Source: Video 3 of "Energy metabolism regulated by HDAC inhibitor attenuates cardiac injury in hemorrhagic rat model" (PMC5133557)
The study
The authors use rats with severe blood loss and hypoxic rat cardiomyoblasts (H9c2 cell line) to study how the HDAC inhibitor valproic acid (VPA) acts on heart energy metabolism, and test what the mitochondrial protein MCL-1 does in it.

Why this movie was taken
It is one of a set of live recordings comparing control, MCL-1-overexpressing and gene-silenced H9c2 cells, each with or without VPA. Here the cells carry the MCL-1 overexpression plasmid (pCMV6-AC-MCL-1), are subjected to hypoxic injury, and receive no VPA. In the study's methods hypoxia is mimicked with CoCl2. Green shows mitochondria; the text available does not name the dye or reporter. Single panel, DeltaVision microscope, channel label W=523. The printed clock runs from 0 to about 13 h over 79 frames, so about 10 min apart if evenly spaced; how clock zero relates to the start of hypoxia is not stated. Scale bar 25 µm.

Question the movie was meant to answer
What happens to the mitochondria of MCL-1-overexpressing cells over time under hypoxic injury without VPA?

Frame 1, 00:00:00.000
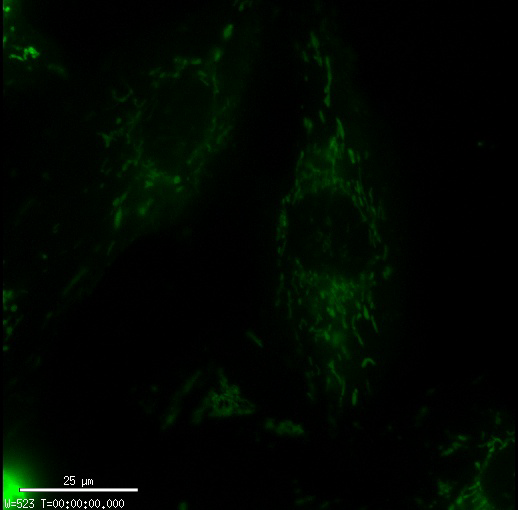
These H9c2 cardiomyoblasts run on mitochondria that continually fuse, divide and travel along microtubules, so the shape of the network reflects the balance of fusion and fission as well as stress. MCL-1, overexpressed here, is known from other work to act in two places: on the outer membrane it restrains BAX and BAK and so blocks cytochrome c release, while a matrix form supports cristae, ATP synthase assembly and fusion. CoCl2 stabilises HIF-1α and adds oxidative stress without actually removing oxygen, which favours glycolysis, fission and mitophagy. The experiment asks whether extra MCL-1 alone, without VPA, keeps mitochondria intact under that load.

At clock zero, the two most completely visible cells are elongated and still spread. Their mitochondria crowd around the unlabelled nucleus and extend toward the cell ends, mostly as short rods and threads aligned with the long axis, while a neighbour at the lower edge has longer, branched tubules. The network is therefore partly divided but not collapsed into dots. Whether this reflects early injury or the normal H9c2 range is unclear, because prior exposure is unknown. An intense, blurred source at one corner may be a rounded, dying cell. Since the label is unnamed, brightness cannot yet be read as membrane potential.

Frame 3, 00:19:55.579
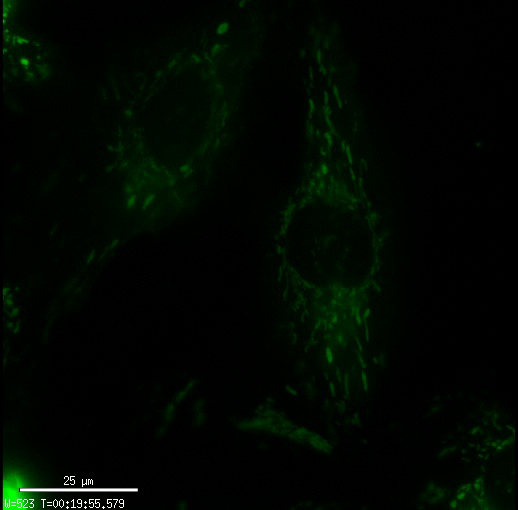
The mitochondria in both main cells stay motile and separate over these 20 minutes, which argues against immediate network collapse under the CoCl2 load. In the central cell the rods are rearranged but still lie along the long axis, in line with microtubule transport, and thin threads now trace the nuclear margin. A curved mitochondrion still visible at 10 minutes can no longer be picked out, so it has straightened, divided or left the focal plane.

Two neighbours at the field's edges look different: the branched tubules in the lower one give way to shorter pieces, and the threads in the upper one to brighter dots. Local fission, perhaps driven by DRP1, would fit, but so would a focal shift.

Between the cells, a finely textured patch becomes one continuous band by 10 minutes, and a small rod slides toward the central cell's lower end. This is probably a moving cell margin; whether its signal is mitochondrial is unclear.

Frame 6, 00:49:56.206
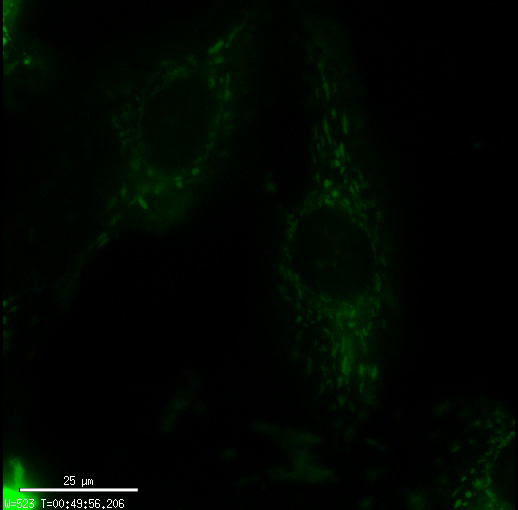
The central cell shortens its mitochondria locally rather than throughout. At its lower end the long rods present until about 30 minutes give way to stubby rods and dots by 50 minutes, when the longest tenth exceed only about 1.8 µm, against 2.5–3.6 µm over the first half hour. Above the nucleus grains mix with rods, but the pieces are no shorter overall than at the start. Looped threads still lie just below the nucleus at 40 minutes, and fine perinuclear threads remain. Local fission outpacing fusion, as CoCl2 stress can cause, would fit, but tilting or slight defocus of one cell end would also shorten rods. No mitochondria have visibly swollen, and both cells stay spread.

In the neighbouring cell, rods line up within the upper process and along the nuclear flank, consistent with continued transport and so with ATP supply.

The band between the cells broadens, blurs and fades, as do the rods beside it, probably because thin cell margins spread or leave focus. The signal is also dimmer overall, but bleaching or focus drift could explain this, so it is not evidence of depolarisation.

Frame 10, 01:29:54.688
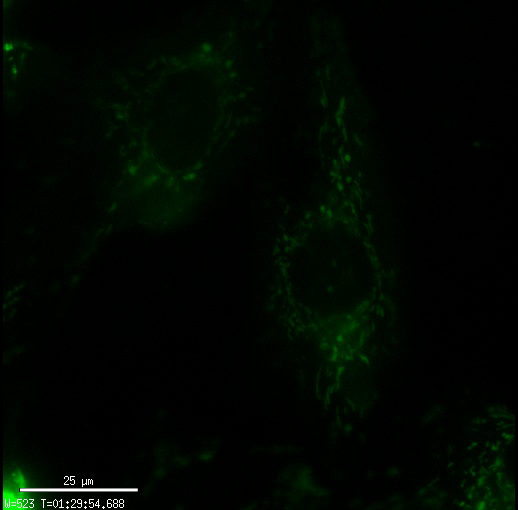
The central cell keeps remodelling its mitochondria rather than moving steadily toward fragments. Its lower end, filled with stubby rods at 50 minutes, now carries long, wavy threads, while rounded grains persist just above the nucleus. The shortening I described earlier therefore looks reversible, or partly due to tilt and focus. Renewed fusion or stretching along microtubules could produce the threads. The nucleus has also moved about 3–4 µm toward that end, and mitochondria reach farther into it, so the cell is probably migrating, with motors and cytoskeleton still working.

The neighbouring cell reorganises differently. The rods in its upper process draw into a compact cluster by about 70 minutes; short mitochondria then point outward around the nucleus, and a bright rounded body remains near the process base. The process has probably retracted or left focus as the cell lost polarity. One rounded body could be a fragmented or swollen mitochondrion, but does not establish injury. Neither cell shows generalised swelling or network collapse.

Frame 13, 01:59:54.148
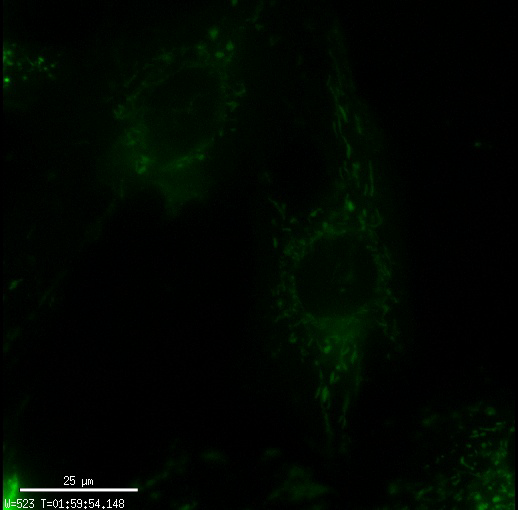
The two main cells are now diverging: the central cell keeps a polarised network, while its neighbour shows the first shapes suggestive of mitochondrial stress. In the central cell, grains gather above the nucleus for about 20 minutes, then thin out as slender rods file along the upper process. The wavy threads at the lower end give way to stubbier rods, with fine threads reaching the tapering tip. Because one end lengthens as the other shortens, local transport and fusion–fission balance explain this better than a cell-wide collapse, though focus may contribute.

In the neighbour, mitochondria that pointed outward toward the central cell draw back against the nucleus. Several rounded bodies now sit on the upper flank, where one stood out before, and a few mitochondria look curled or ring-like beside the lower nuclear margin. In other cells, hypoxia and oxidative stress produce such rings, but looped tubules would look similar. The lobe beneath its nucleus becomes ragged and pointed, so this cell is probably still reshaping its margin.

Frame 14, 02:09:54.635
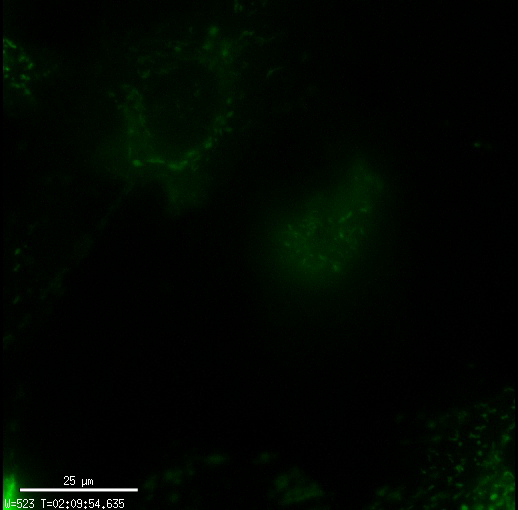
The central cell abruptly rounds up, losing the polarised shape it had kept for two hours. Within 10 minutes its roughly 90 µm body contracts to a hazy mass about 30 µm long and 19 µm wide. The lower process is gone and only a blunt stub marks the upper one, while short rods and dots lie scattered where a clear nucleus stood inside a mitochondrial ring. Neighbours stay in focus, so this is a real change in this cell, its haze probably coming from a now taller body.

Such speed implies actomyosin contraction with loss of adhesions. Mitotic entry would fit: in other cells CDK1 activates DRP1, dividing mitochondria as the nuclear envelope breaks down [PMC8595210]. Apoptotic contraction or detachment fits too. No blebs or daughters are visible, so the cause is open, and a plane through a rounded cell would also shorten mitochondria.

The neighbour stays spread; its ring-like mitochondria give way to short rods along the lower nuclear margin, weakening my earlier suggestion that it was the more stressed cell.

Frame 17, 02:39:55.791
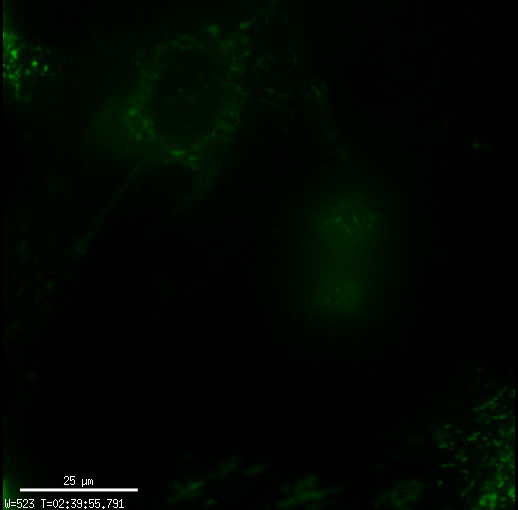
The central cell is most likely dividing, which resolves the cause left open when it rounded up. It compacts into a nearly round mass over 20 minutes, then resolves into two lobes about 16 µm apart by 2 h 40, as expected at anaphase or early cytokinesis. Chromosomes are unlabelled and haze still bridges the lobes, so complete separation is not shown. About 30 minutes from rounding to two lobes suits mitosis better than apoptotic contraction, and no blebs appear. Short rods occupy the upper lobe and fainter grains the lower, so both probably inherit mitochondria. The fragmentation here is therefore better explained by mitotic fission and a tall cell than by CoCl2 injury.

Above this cell, a rod and later a thin strand could mark a retraction fibre or the neighbour's spreading margin. That neighbour stays spread, with mitochondria ringing its nucleus and some looped on one flank. The cell at the upper-left edge shows brighter, rounder bodies, possibly stress or a focal change.

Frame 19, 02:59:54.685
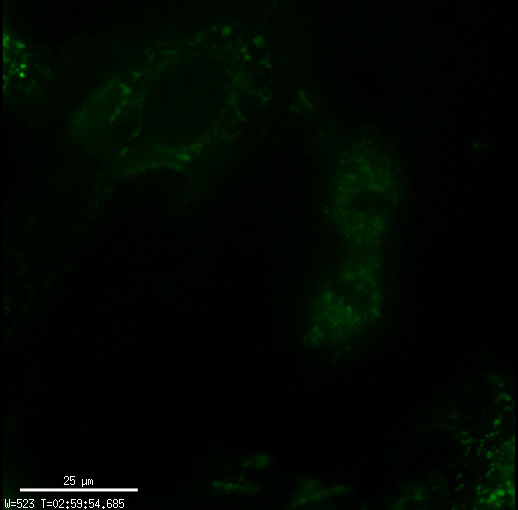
The central cell completes the main steps of division and its two daughters begin to re-spread, which confirms mitosis over injury as the cause of rounding. Each lobe gains a mitochondria-free centre, clear in the upper one by 2 h 50 and in both by 3 h, probably where a nucleus is re-forming. The lobe centres stay about 17 µm apart at first, then reach roughly 23 µm as both daughters elongate away from each other and their haze thins, consistent with flattening and renewed adhesion. Faint signal still joins them, so abscission is not shown.

Both daughters inherit abundant mitochondria, still mostly grains and short rods. Fusion after mitosis would be expected to lengthen them, so failure to do so later would be more informative than fragmentation now. The upper daughter extends toward the strand noted earlier, favouring a retraction fibre that guides re-spreading.

The neighbour extends its left lobe, with mitochondria strung along that flank and its concave lower margin. Rounded bodies persist at its upper end, without general collapse.

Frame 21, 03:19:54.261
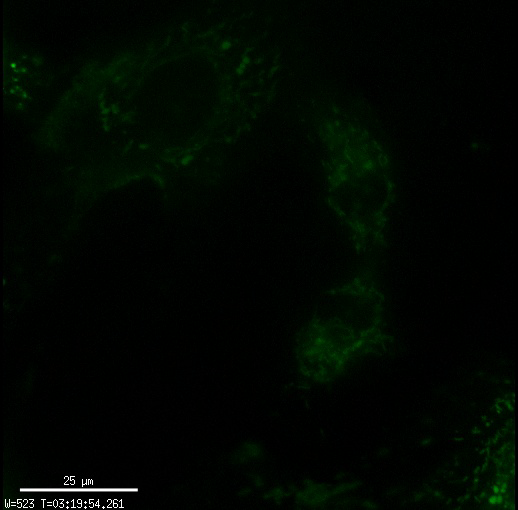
The two daughters continue mitotic exit, rebuilding an interphase layout despite the CoCl2 load. Their mitochondria-free centres widen from about 7–8 to roughly 12 µm and gain crisp margins, as expected when nuclei re-form and swell through nuclear import and chromatin decondensation, although flattening would also reveal them better. The gap between the sisters clears of most mitochondria as the nuclei move about 5 µm farther apart; a faint bridge could remain, so abscission is still unproven.

Both daughters concentrate mitochondria on the side away from their sister, probably along reorganising microtubules. The lower daughter's grains give way to finer threads beside its nucleus, an early sign of refusion, though better focus may contribute. The upper daughter reaches the strand's position as that signal disappears, further supporting guided re-spreading.

The neighbour advances its left lobe another 6–7 µm, while short rods spread along its opposite flank. A few rounded bodies persist, but continued protrusion and mitochondrial rearrangement argue against energetic failure.

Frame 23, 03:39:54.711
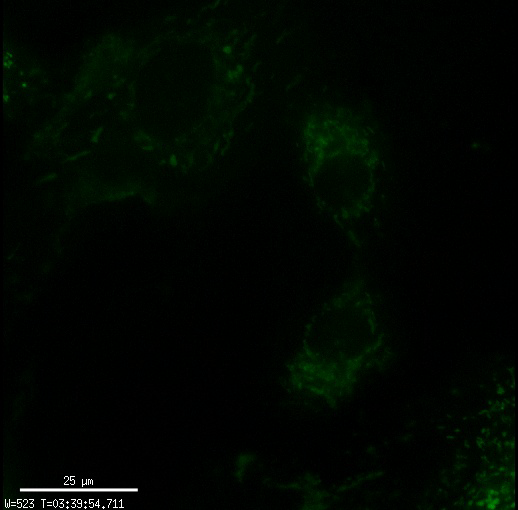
The two daughters keep separating and rebuilding interphase architecture despite the CoCl2 load. Their nuclei move from about 25 to 32 µm apart, and the mitochondria-free centres become rounder and more complete, about 12–14 µm across, consistent with nuclear growth and cell flattening. Each daughter now tapers toward its sister, and a rod lies along the upper one's tail. A thin bridge may therefore still connect them, with abscission unproven.

Both daughters keep most mitochondria in a cap on the side away from their sister, perhaps around a repositioned centrosome. The lower daughter's cap turns grainy at 3 h 30, then shows short threads again. The refusion I suggested is therefore tentative, as focus could explain the swing.

In the neighbour, the cluster left of the nucleus gives way to separate rods strung into the left lobe, which suggests outward transport along microtubules. Rounded bodies persist on its opposite flank. The lower-right cell now shows more dots and fewer threads, so fission there is possible, but a focal shift is not excluded.

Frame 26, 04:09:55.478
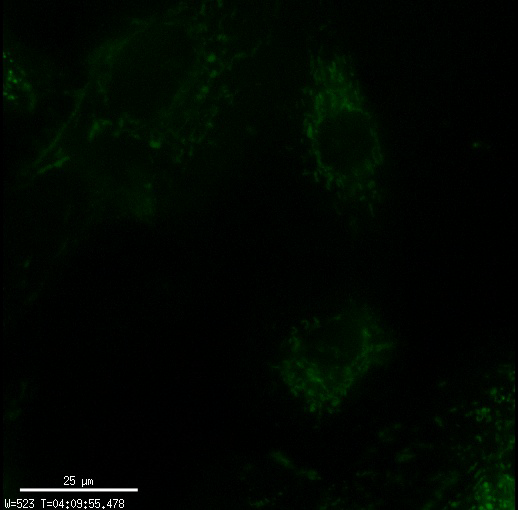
The upper daughter changes from re-spreading to polarised migration, while its sister flattens largely in place. The upper nucleus moves about 9 µm away from the lower one, mostly after 3 h 50, and its mitochondrial cap reaches about 11 µm farther ahead. By 4 h, rods in that cap line up with the direction of travel, as expected if microtubules now guide mitochondria toward an advancing front. The rod in its tail draws in, and the mitochondria-free gap between the sisters widens from about 4 to 15 µm. Abscission is therefore likely, although an unlabelled bridge could persist.

The lower daughter becomes polygonal with a short lateral process. Its mitochondria spread as separate grains and short rods, so lasting refusion is still not shown there.

In the neighbour, long threads appear along the left lobe, perhaps through fusion or stretching as the lobe extends. Rounded bodies persist in a row on the opposite flank, so any stress there remains local. Continued motility argues against energetic failure, but without controls this cannot be credited to MCL-1.

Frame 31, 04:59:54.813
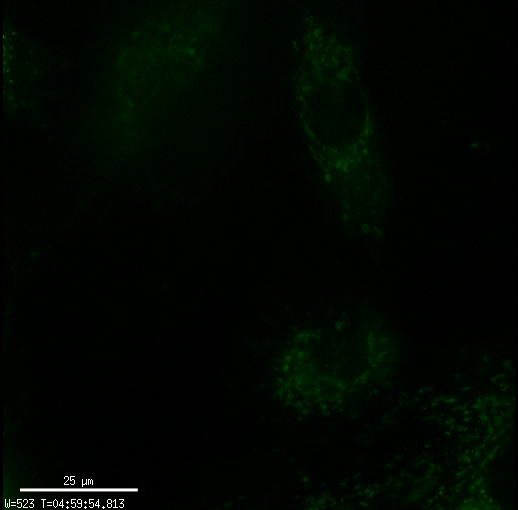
The neighbouring cell now rounds up abruptly, much as the central cell did before dividing. Until 4 h 50 it is spread, with rods and a few rounded bodies around a large, clear nucleus, while the threads in its left lobe gradually fade. Ten minutes later the lobe is gone and a hazy, elongated mass roughly 20 µm wide and at least 35 µm long remains, reaching the field edge. Other cells stay in focus, so this cell has probably contracted and grown taller. Short rods and grains, with a few loops, now lie scattered through the mass and no clear nuclear zone remains. This fits mitotic fission and nuclear envelope breakdown, so mitotic entry is the leading guess, but apoptotic contraction or detachment remains possible; two lobes would support division.

The upper daughter moves its nucleus another 6–7 µm forward and stretches from about 31 to 46 µm, leaving grains in a trailing tail. Long threads now follow its nuclear flanks, the best sign yet of refusion after mitosis, though stretching may contribute. Its sister stays in place and loses its lateral process; threads lie along that process at 4 h 30, but grains and short rods then dominate.

The lower-right cell now shows aligned short rods, weakening my suggestion of progressive fission there.

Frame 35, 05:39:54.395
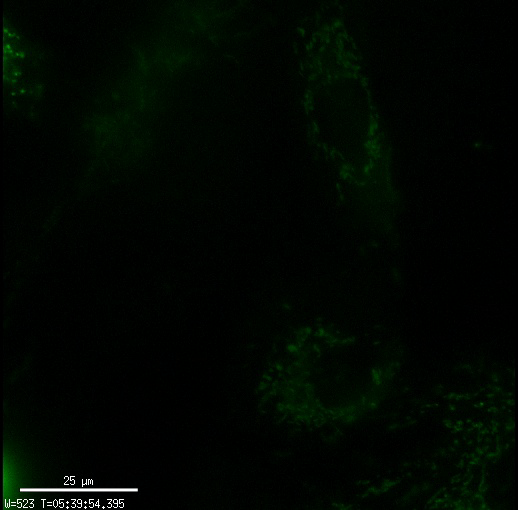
The neighbour that rounded up is most likely dividing, as I guessed. It is most compact at 5 h 20, with few mitochondria resolvable in its haze. At 5 h 30 mitochondria gather in two groups at opposite ends of the mass, and by 5 h 40 these are two bodies about 20 µm apart joined by a narrower waist. Some 40 minutes from rounding to two bodies matches the earlier division, and no blebs appear, so mitosis now fits better than apoptotic contraction. Daughter nuclei are not yet visible. A thin process reaches from the lower body toward its former left lobe from 5 h 10 onward, probably a retraction fibre kept from the spread cell.

The upper daughter stops advancing: its nucleus drifts about 2 µm back toward its sister. Rods enter its tail for half an hour and are mostly gone by 5 h 40, while threads along the nucleus give way to shorter pieces. Its refusion thus looks reversible, or partly a matter of focus. The lower daughter shifts its nucleus 4–5 µm away from its sister and keeps short mitochondria, mainly on one side.

The upper-left cell shows more bright, rounded bodies, possibly fragmented mitochondria, but more of it may simply have entered the field.

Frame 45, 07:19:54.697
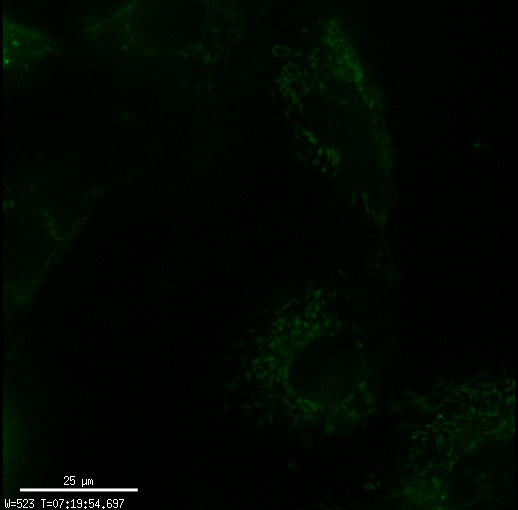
The neighbour completes a second division. Its two halves move from about 20 to 37 µm apart by 6 h and to nearly 60 µm by 6 h 30. A strand with mitochondria spans them until about 6 h 20 and then can no longer be followed as a short tail draws back toward the lower daughter, suggesting a stretched bridge that thinned or was cut. One daughter re-spreads at the left edge and the other settles at the top edge; each shows a mitochondria-free centre, probably the nucleus, by 6 h 30. Two divisions under CoCl2 show that these cells can still meet mitotic energy demands.

The first division's upper daughter broadens modestly. Short mitochondria line its left flank, rods re-enter its tail, and one ring or closed loop appears near the front, too isolated to indicate stress. Its sister shifts its nucleus 3–4 µm leftward yet remains granular more than four hours after division: at 7 h 20 the longest tenth of its pieces exceed about 2.1 µm, against 3.5 µm in the upper daughter. Persistent fission or weak fusion there becomes more plausible. Threads return in the lower-right cell, and the upper-left cell's bright bodies dwindle, so neither shows progressive fragmentation.

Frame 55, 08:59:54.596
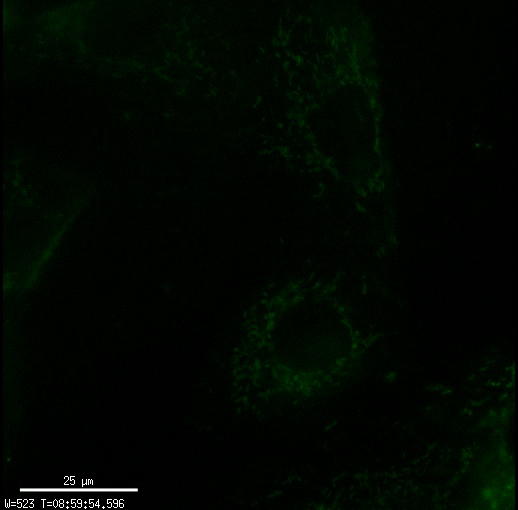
The first division's two daughters settle into interphase layouts, with no progressive mitochondrial collapse under CoCl2. The lower daughter's nucleus drifts about 7–8 µm toward its sister, reversing its earlier separation, while mitochondria populate the sparse flank facing the lower-right cell. By 8 h 30 short threads follow that nuclear margin, and by 9 h a branched element points outward. Because most of its mitochondria remain grains or short rods, this only slightly weakens my suggestion of persistent fission; any refusion is local.

The upper daughter's mitochondria spread outward from its left nuclear flank as separate short rods, and a thread lines the opposite margin. Flattening with transport along microtubules would fit, though clearer focus may reveal some of them.

The lower-right cell's nucleus, fully clear at 8 h 20, slides out of view by about 8 h 50, so this cell is probably migrating away. From about 8 h 30 a dense field of fine, short mitochondria fills in along the lower edge, from its spreading flank or another cell moving in. At the top edge, the second division's daughter shows dispersed short mitochondria, consistent with continued re-spreading.

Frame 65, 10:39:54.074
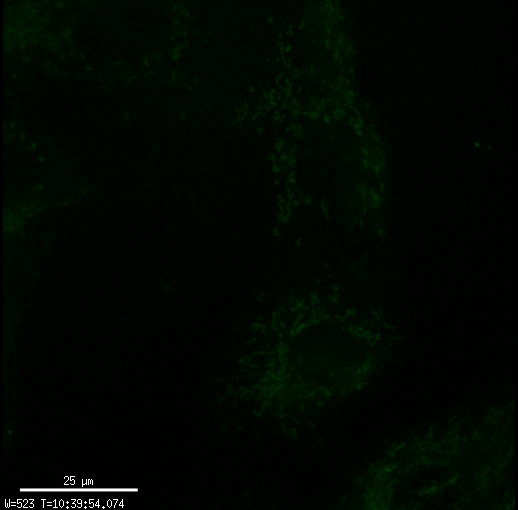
The two daughters of the first division stay motile and keep reshaping their mitochondria, with no sustained collapse more than seven hours after dividing. The upper daughter's nucleus holds its place until about 9 h 50, then moves about 8 µm toward its sister, probably pulled or pushed by the cytoskeleton. Mitochondria line both nuclear flanks; fine threads reach toward the sister by 10 h 20, but by 10 h 40 stubby rods and a few curled or ring-like forms dominate. Such curls can accompany oxidative stress, yet a turning tubule would look similar.

The lower daughter's nucleus shifts about 4–5 µm away from its left flank and looks more oval, while short threads fan outward there. This further weakens my suggestion of persistent fission, although many short pieces remain.

The left-edge cell retracts its straight margin and shows sparse, rounded bodies, so local stress or defocus is possible. At lower right, a cell advances into view with mitochondria around a dark centre, perhaps its nucleus. Dimmer signal may be bleaching.

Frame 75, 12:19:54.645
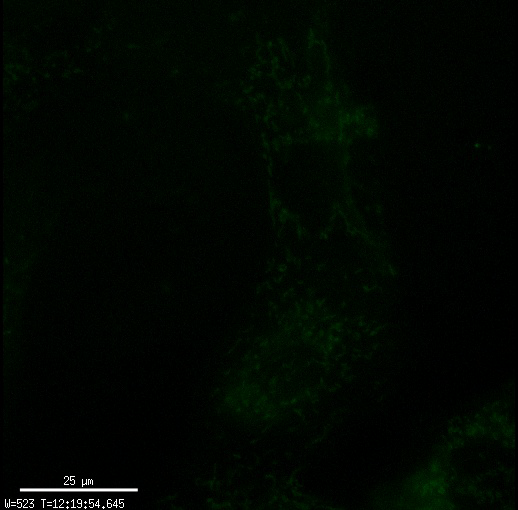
The two daughters stay motile and keep redistributing their mitochondria nine hours after dividing, with no cell-wide collapse under CoCl2. The lower one changes most: its nucleus is crisp until about 11 h 30, then the clear zone shifts several µm leftward and fades as short mitochondria and haze cover it. The cell has probably tilted or thickened there, although focus would also blur the margin. Its mitochondria remain mostly grains and short rods, so lasting refusion is still unproven.

The upper daughter's nucleus drifts about 4 µm leftward. Stubby flanking mitochondria give way to thin threads, while a blunt, hazy shoulder persists beside its upper nuclear margin, probably a local protrusion. By 12 h 20 short mitochondria and one ring populate the gap between the sisters. Outward transport from either cell could place them there; one ring does not establish stress.

The left-edge cell leaves view by 11 h 50, and the lower-right cell draws back its margin. Threads appearing below the lower daughter probably belong to another cell moving in.

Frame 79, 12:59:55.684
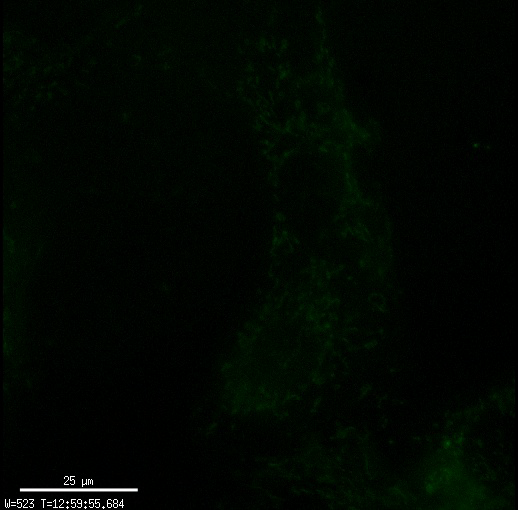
Both daughters keep rearranging their mitochondria to the end of the recording, without cell-wide collapse under CoCl2. In the upper one, the thin threads along the left nuclear flank give way to separate short pieces within about 20 minutes, and few remain there by 13 h, while the opposite flank fills. The blunt shoulder beside its nucleus thins and fades, as expected if a local protrusion is retracting or flattening.

The lower daughter's nuclear zone reappears by 12 h 50 and then dims again, so its earlier fading was a reversible tilt or focal change, not nuclear loss. On its right flank, curved and then parallel threads give way to short rods and one ring about 3 µm across, too transient and isolated to show progressive stress. Mitochondria of the cell below extend toward the lower-right cell, probably as its margin spreads.

Over 13 h these MCL-1-overexpressing cells divide and move, with mostly short but dynamic mitochondria. Without controls, their endurance cannot be credited to MCL-1, and the dim signal cannot be read as depolarisation.

